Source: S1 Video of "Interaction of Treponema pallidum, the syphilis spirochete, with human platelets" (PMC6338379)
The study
The authors mix live T. pallidum, the spirochete that causes syphilis (grown in and extracted from rabbit testes), with fresh platelets from healthy human donors. They watch them by darkfield video microscopy and use flow cytometry to ask whether and how the two affect each other.

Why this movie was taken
It is part of the first, basic description of viable treponemes co-incubated with platelets. The caption names one treponeme and one spread platelet; the paper describes the spread form as fully activated, very thin and enlarged in area. Nothing is stained: it is a single greyscale darkfield view, where anything that scatters light looks bright. The sample is a thin layer (4 µL) between slide and cover glass, viewed at 1000x with a 100x oil objective; video exposures in the study were 3–40 ms. The co-incubation time of this sample is not given. No clock or scale bar is visible in the frames supplied, and the frame interval is not stated.

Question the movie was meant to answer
What does a live treponeme do over time in the presence of a spread platelet, and does its position, shape or movement relate to the platelet?

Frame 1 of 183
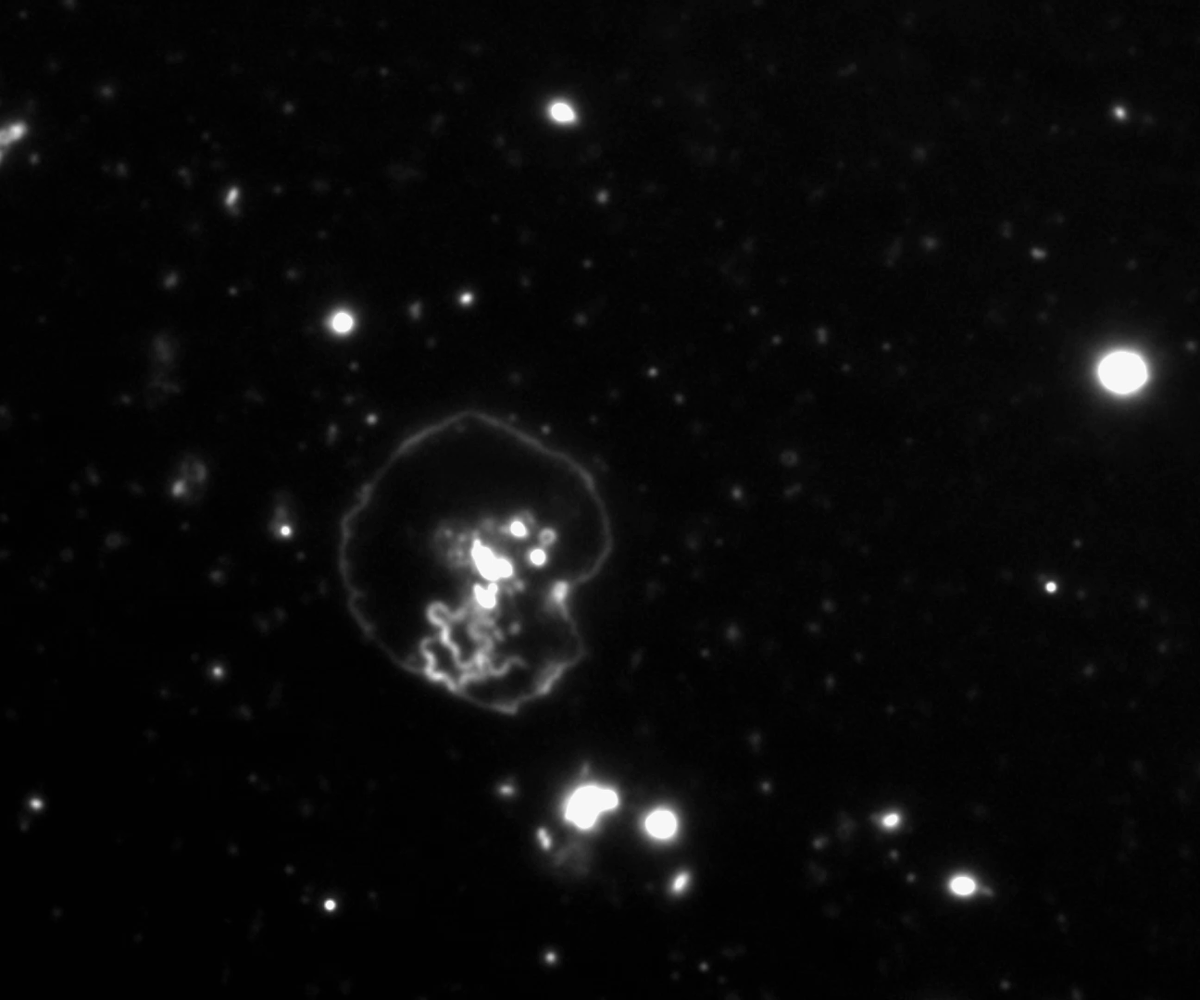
A human platelet has spread flat on the glass, and a treponeme appears to lie folded against it. A platelet is an anucleate cell fragment. When activated, it rebuilds its actin, pushes out a thin lamella and gathers granules and organelles toward its centre. This one fits that fully activated state: its lamella scatters so little light that only the thin margin shows, around a strongly scattering central cluster, probably the granule-rich core with some attached particles. The margin is notched on one side, so spreading was uneven or part of the edge has drawn back.

The wavy filament between that core and the nearby margin is most likely the *T. pallidum* cell. In other work, this spirochete is about 0.2 µm thick and 6–15 µm long, and flagella rotating in the periplasm, beneath its outer membrane, bend the whole flexible cell, while surface adhesins can bind host proteins such as fibronectin. Here the filament doubles back on itself within the platelet's outline instead of lying extended.

The experiment asks whether the bacterium keeps bending, crawls or leaves, and whether the platelet constrains it. One frame cannot show motility, or separate attachment from simple overlap above or below the lamella.

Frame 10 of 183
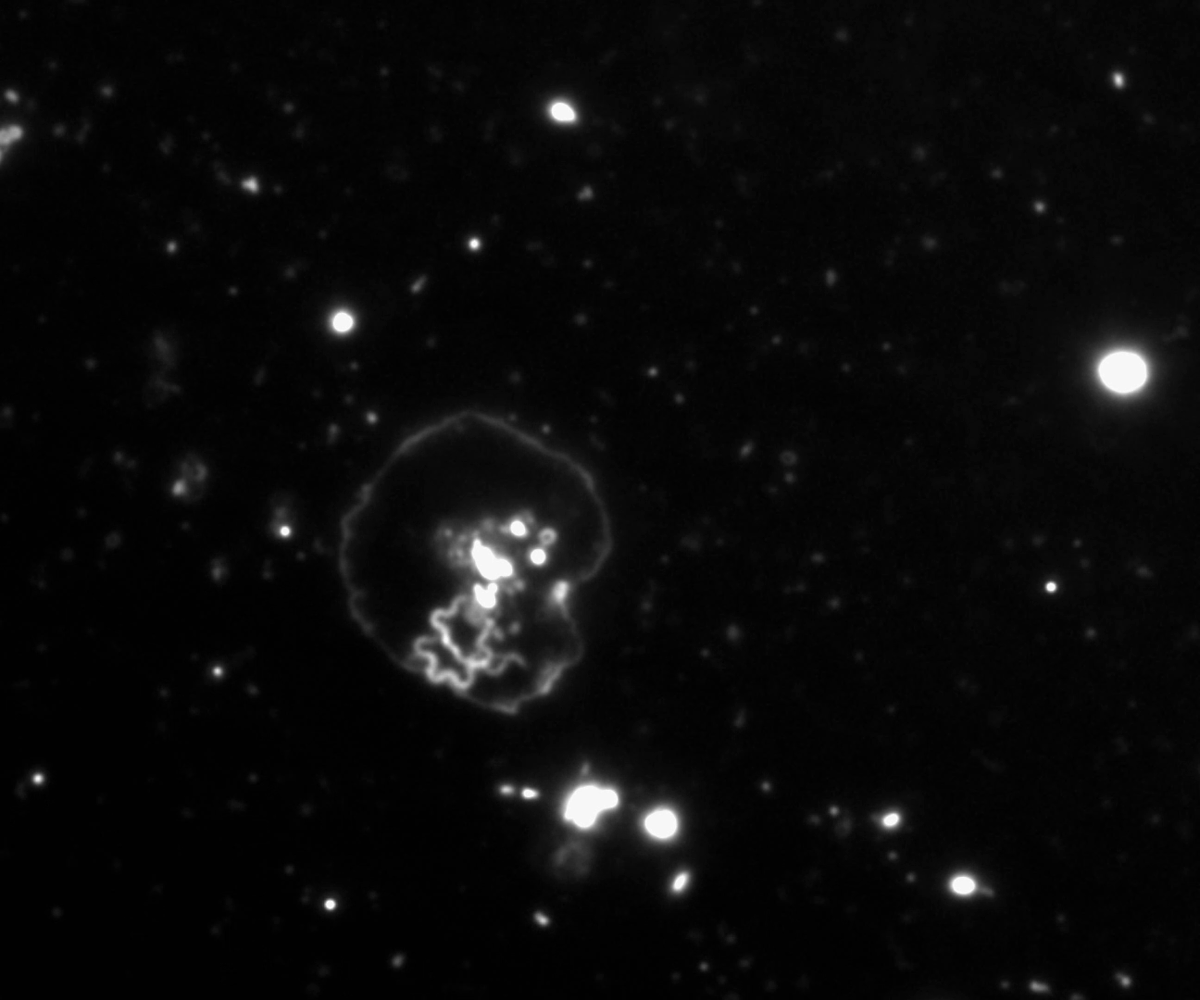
The treponeme is changing shape while the platelet holds still, which fits a live, flexible cell. Between the granule-rich core and the margin, its folded body rearranges: the bends near the core open into a clearer loop, and the outer bends, which already lie at the platelet's edge, shift along it. The bends are redistributed within the fold and are not seen running steadily along the cell in one direction, so rotating periplasmic flagella are a likely driver but their turning is not itself visible. Thermal motion also jostles small free particles here and probably adds to the movement, but the coordinated reshaping of so long a filament makes it a weaker sole explanation.

The bacterium gains no ground. The short wavy stretch pointing toward the notched side keeps nearly the same place while the loops rearrange, so part of the cell may be tethered, perhaps by adhesins, to the platelet or to the glass. The platelet's margin and core are unchanged, so its contraction is not moving the bacterium. Overlap without attachment remains possible.

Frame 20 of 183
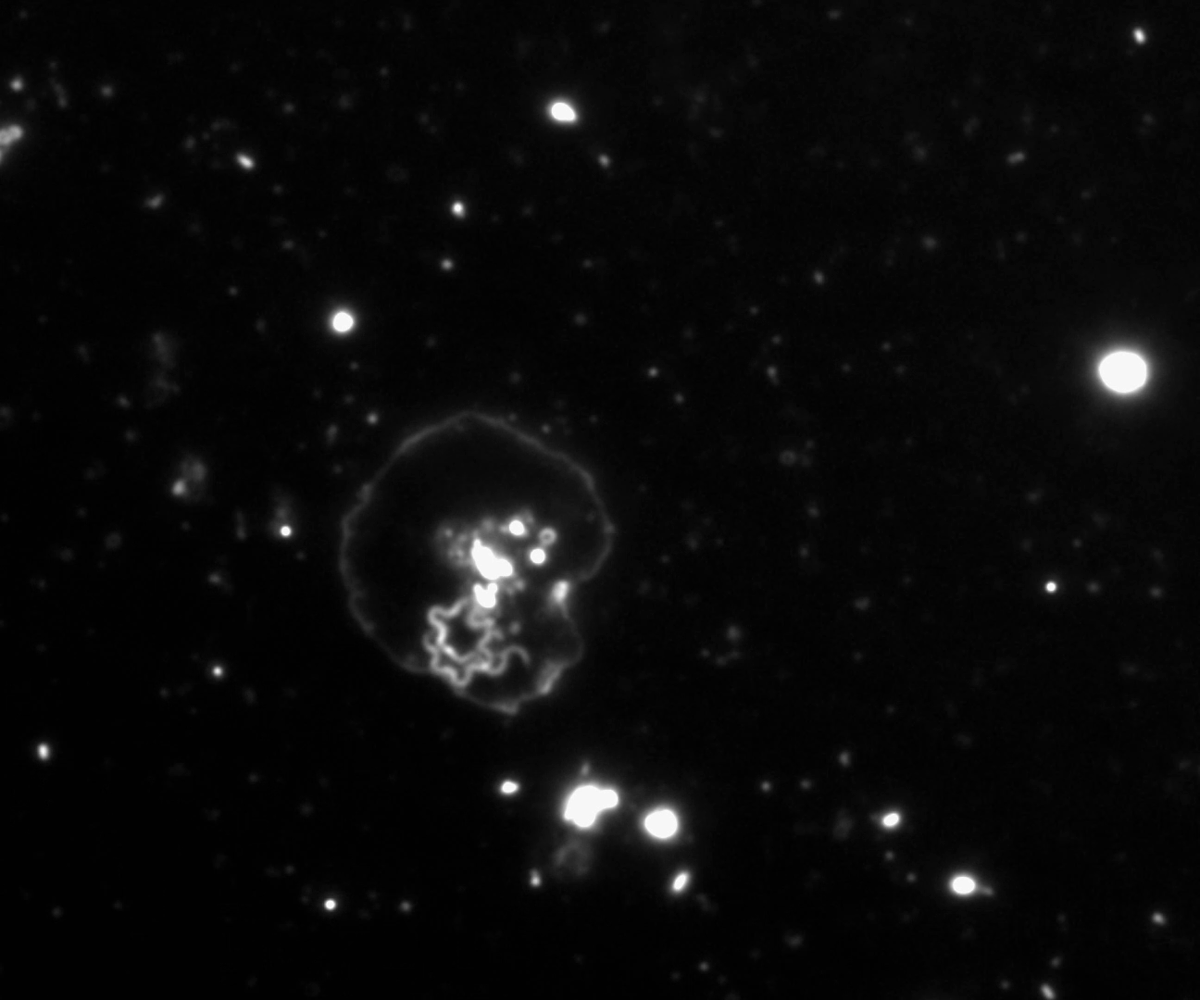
The treponeme keeps bending and gathers its folded body into a tighter bundle without leaving the platelet. The outer fold, which had bulged toward the platelet's margin, draws in beside the inner strand, mostly late in the interval, so the two wavy strands now run close together around an open loop. Flagella rotating in the periplasm probably drive this by shifting bends along the flexible cell, since the waves persist while the fold moves.

The short stretch pointing toward the notched side also arches into a wider hook and reaches slightly farther. That weakens my earlier suggestion that this stretch is tethered; it looks more like a free end. The bends beside the granule-rich core hold their place better, so any anchor is more likely there, though a tangled fold could also hold the cell back.

The platelet's margin and core stay put, so it shows no visible contraction or engulfment to explain the tightening. Attachment to its surface remains unproven.

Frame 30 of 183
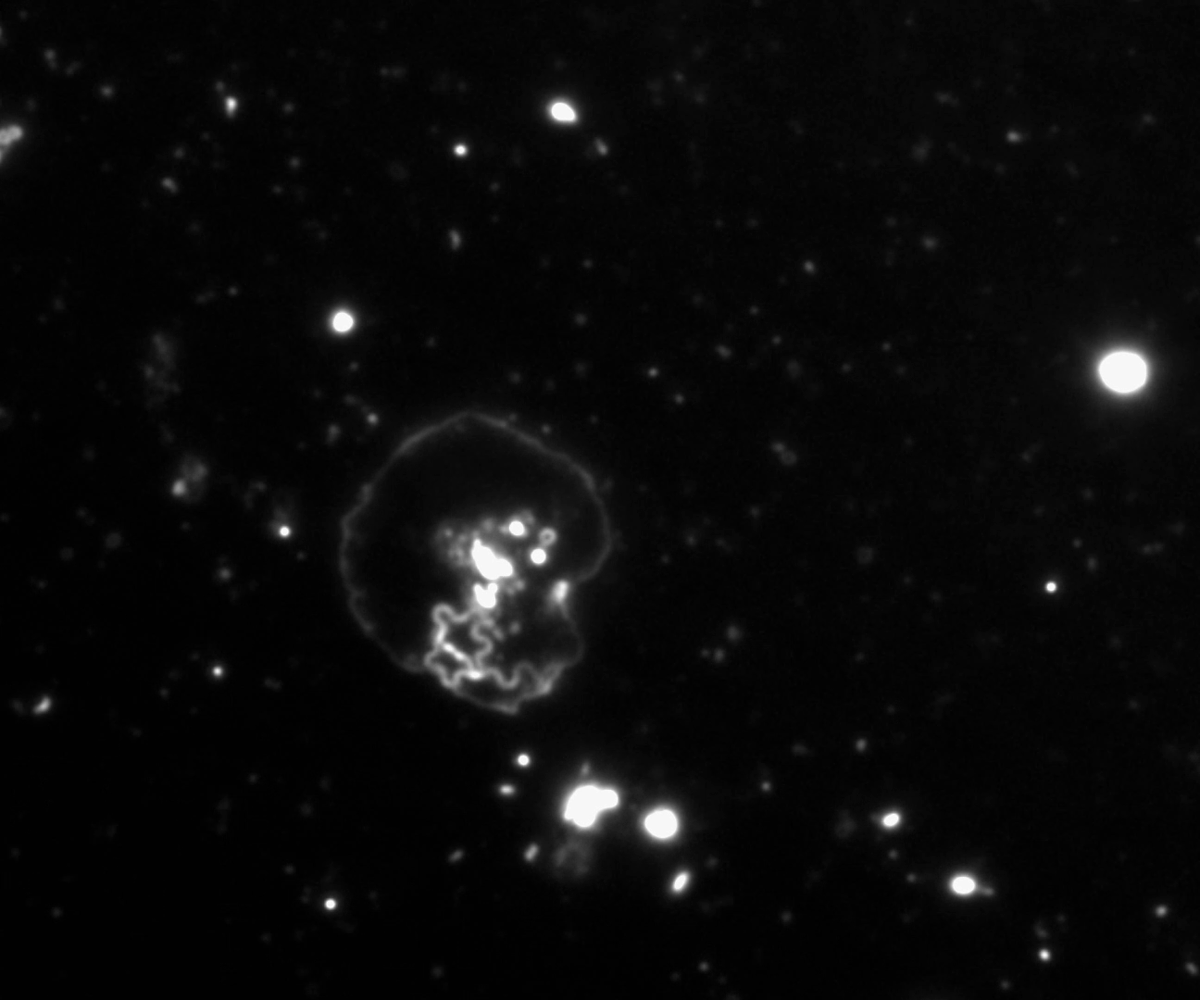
The treponeme unfolds part of its body across the platelet: the end that had been a short hook now runs as a wavy strand out to the thickened margin below the notch. This supports a free, movable end. The reach appears in one abrupt step early in the interval and then holds. Loose particles jump at the same step, so frame spacing may be uneven and the true speed is unknown.

Afterward, the remaining fold rearranges more gradually: its outer strands cross and the enclosed loop narrows, while the bends beside the granule-rich core stay near their place. Flagellar bending has probably slid body length out of the fold, with the core-side region acting as an anchor or a snag. The waves persist along the extended strand, as expected of a helical cell that is bent rather than pulled taut.

The platelet's margin and core show no matching change, so it is not visibly pulling the bacterium. The end now overlaps the margin, but adhesion there is unproven.

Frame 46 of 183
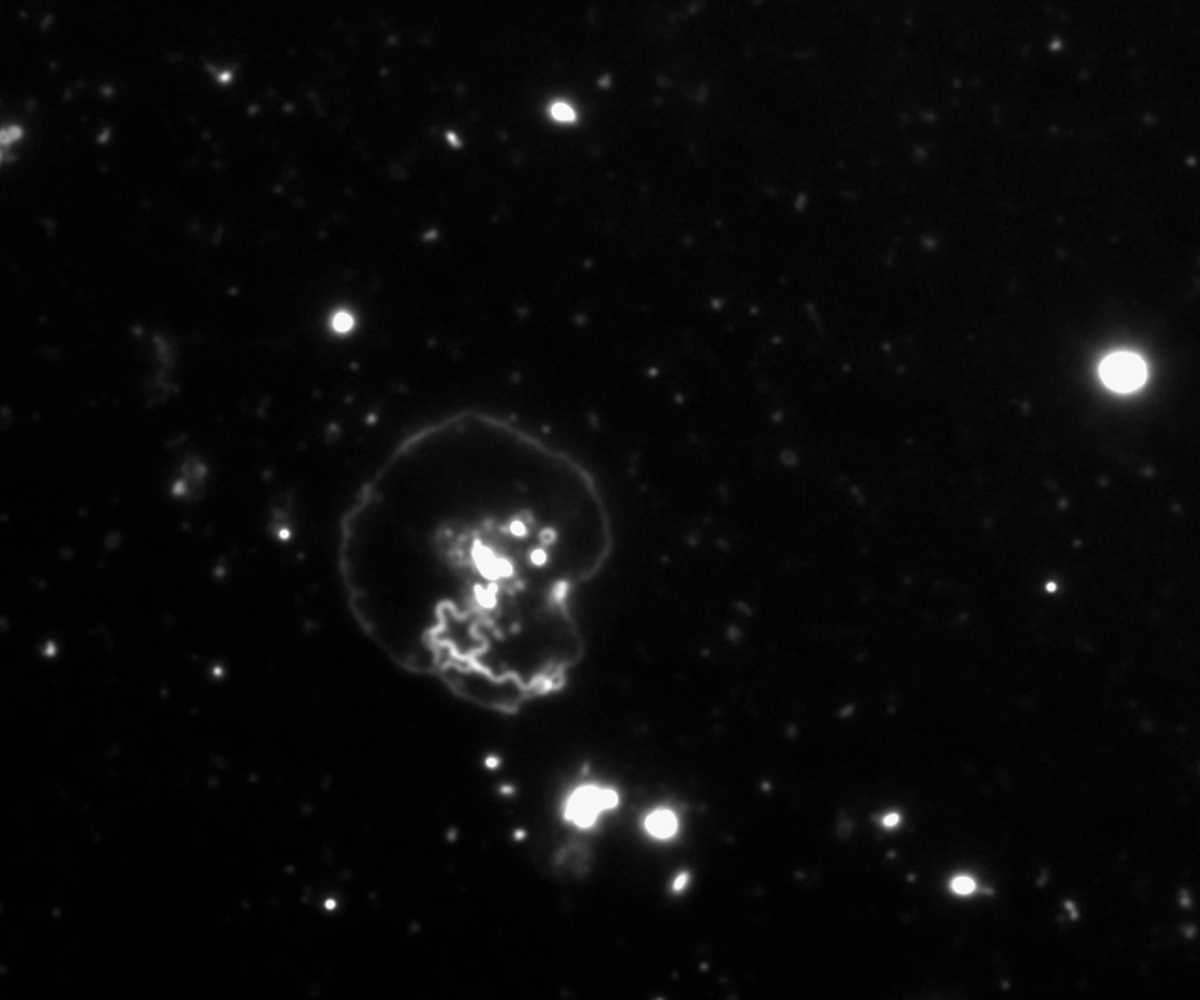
The treponeme shifts more of its body toward the margin below the notch, while both ends of its path stay near their places. Its end first drops along the margin, then arches back up against it, and the strand crossing the lamella keeps deep waves through most of the interval. Only at the close does that strand become straighter and its waves shallower, as its far part bunches into a bright, crumpled knot at the margin, probably where the end has bent back or overlaps itself.

Meanwhile the outer fold draws inward, leaving the platelet's lower margin visible as a separate smooth line. That margin has not moved, so the bacterium lay beside it or over it without being firmly bound along that stretch. The loop near the granule-rich core opens into a star-like outline, but its core-side bends hold their position.

Flagellar bending that pushes body length against an end held or blocked at the margin could produce both the bunching and the flatter strand. A tilt of the helix out of focus could mimic part of this. The platelet shows no matching contraction, and the end's persistence at the margin makes a second contact there more plausible, though unproven.

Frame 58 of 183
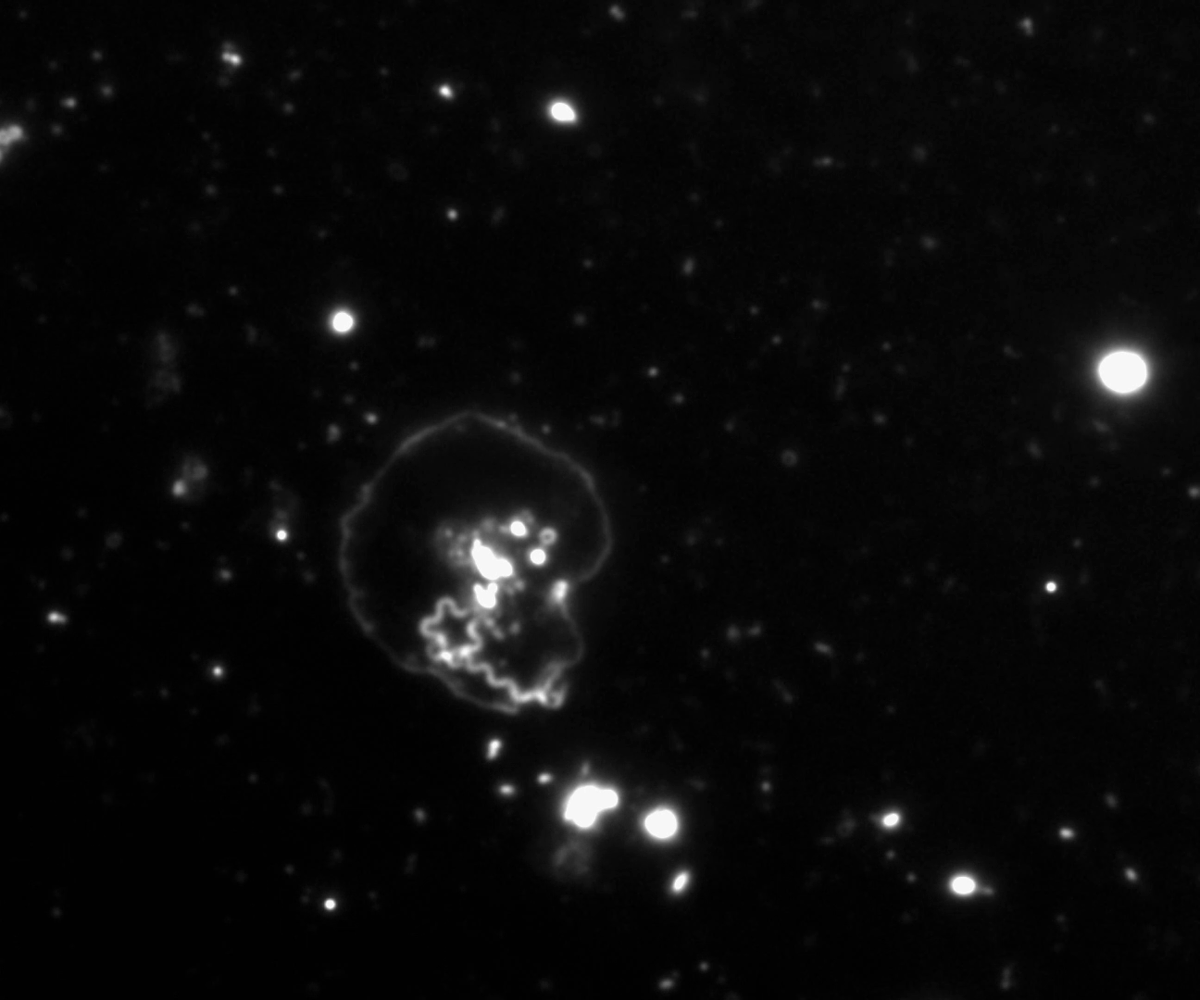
The treponeme's far end works loose from its crumpled knot and swings freely at the platelet's margin. The knot first persists, then gives way to a nearly straight tip reaching along the margin, which soon curls back into a small hook. This weakens my idea of a firm second contact there: the knot was temporary, and the tip can at least pivot and bend, though a weak or intermittent contact remains possible.

As the hook forms, the strand crossing the lamella regains deep, regular waves and its outer part settles closer to the lower margin. Such recovery fits a flexible helical cell still bent by its periplasmic flagella, although elastic recoil after release could contribute.

Nearer the granule-rich core, the crowded strands separate into a clearer star-shaped loop. Its upper bend stays put while its sides shift, so the persistent hold, whether adhesion or entanglement, is still best placed there. The platelet's core and outline barely change, giving no sign that it drives these movements.

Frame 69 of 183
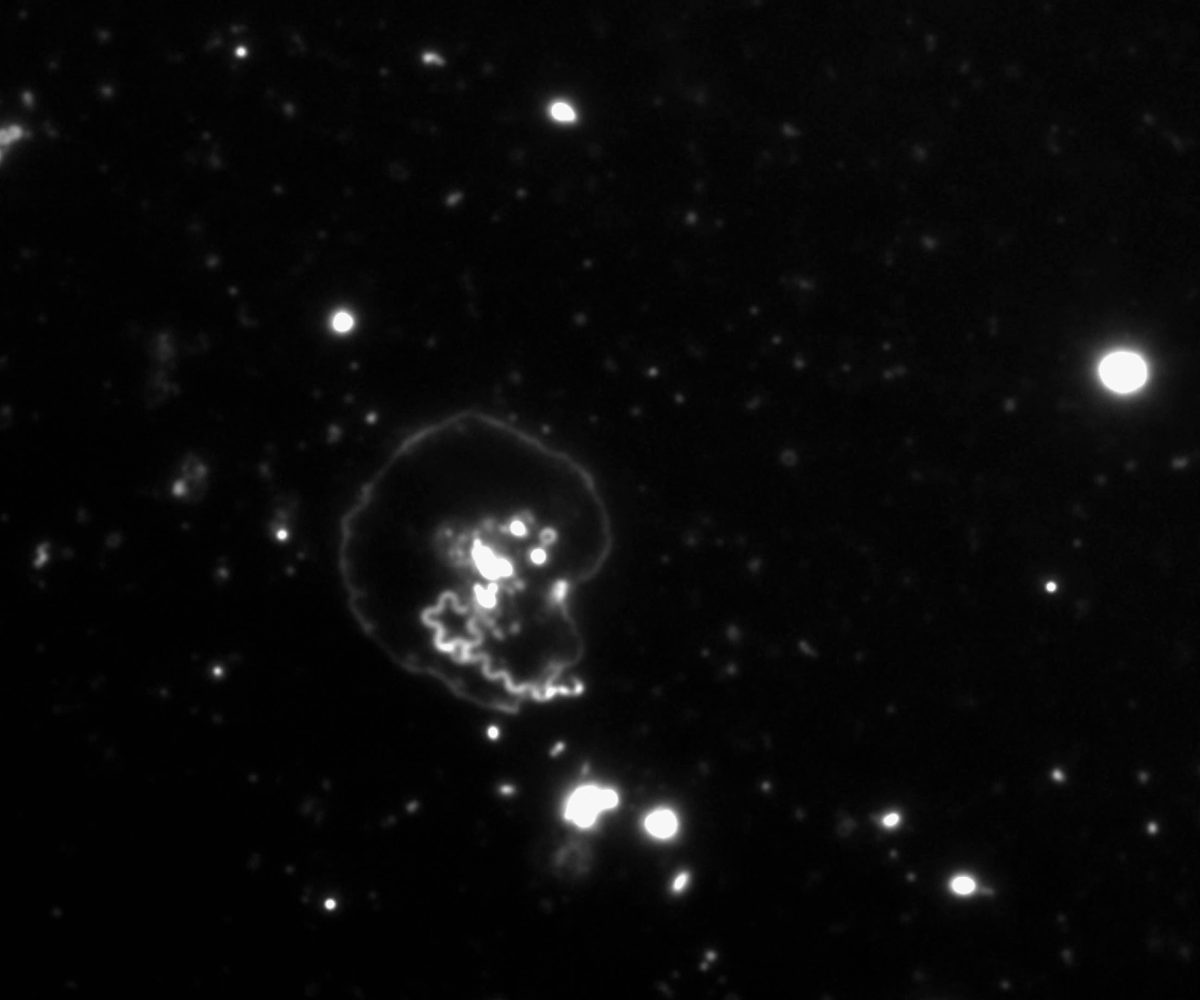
The treponeme uncurls its free end and pushes it just beyond the platelet's visible margin. The tip stays hooked at first, opens abruptly around mid-interval, then lengthens in smaller steps into a finely wavy strand pointing outward. This strengthens the view that the end is not firmly held at the margin. The waves along the tip fit flagellar bending that reaches close to the cell pole, although elastic uncurling and thermal motion could also help release the hook.

Behind the tip, the outer strand shifts inward, widening the gap from the platelet's lower margin, so it is not fixed along that edge. The star-shaped loop near the granule-rich core moves only slightly and keeps its folds. The cell therefore reaches outward without pulling the rest of its body along, as expected if adhesion or entanglement still holds it near the core. The platelet's core and margin do not follow the moving tip, so neither pulling by the platelet nor a strong pull on its edge is evident.

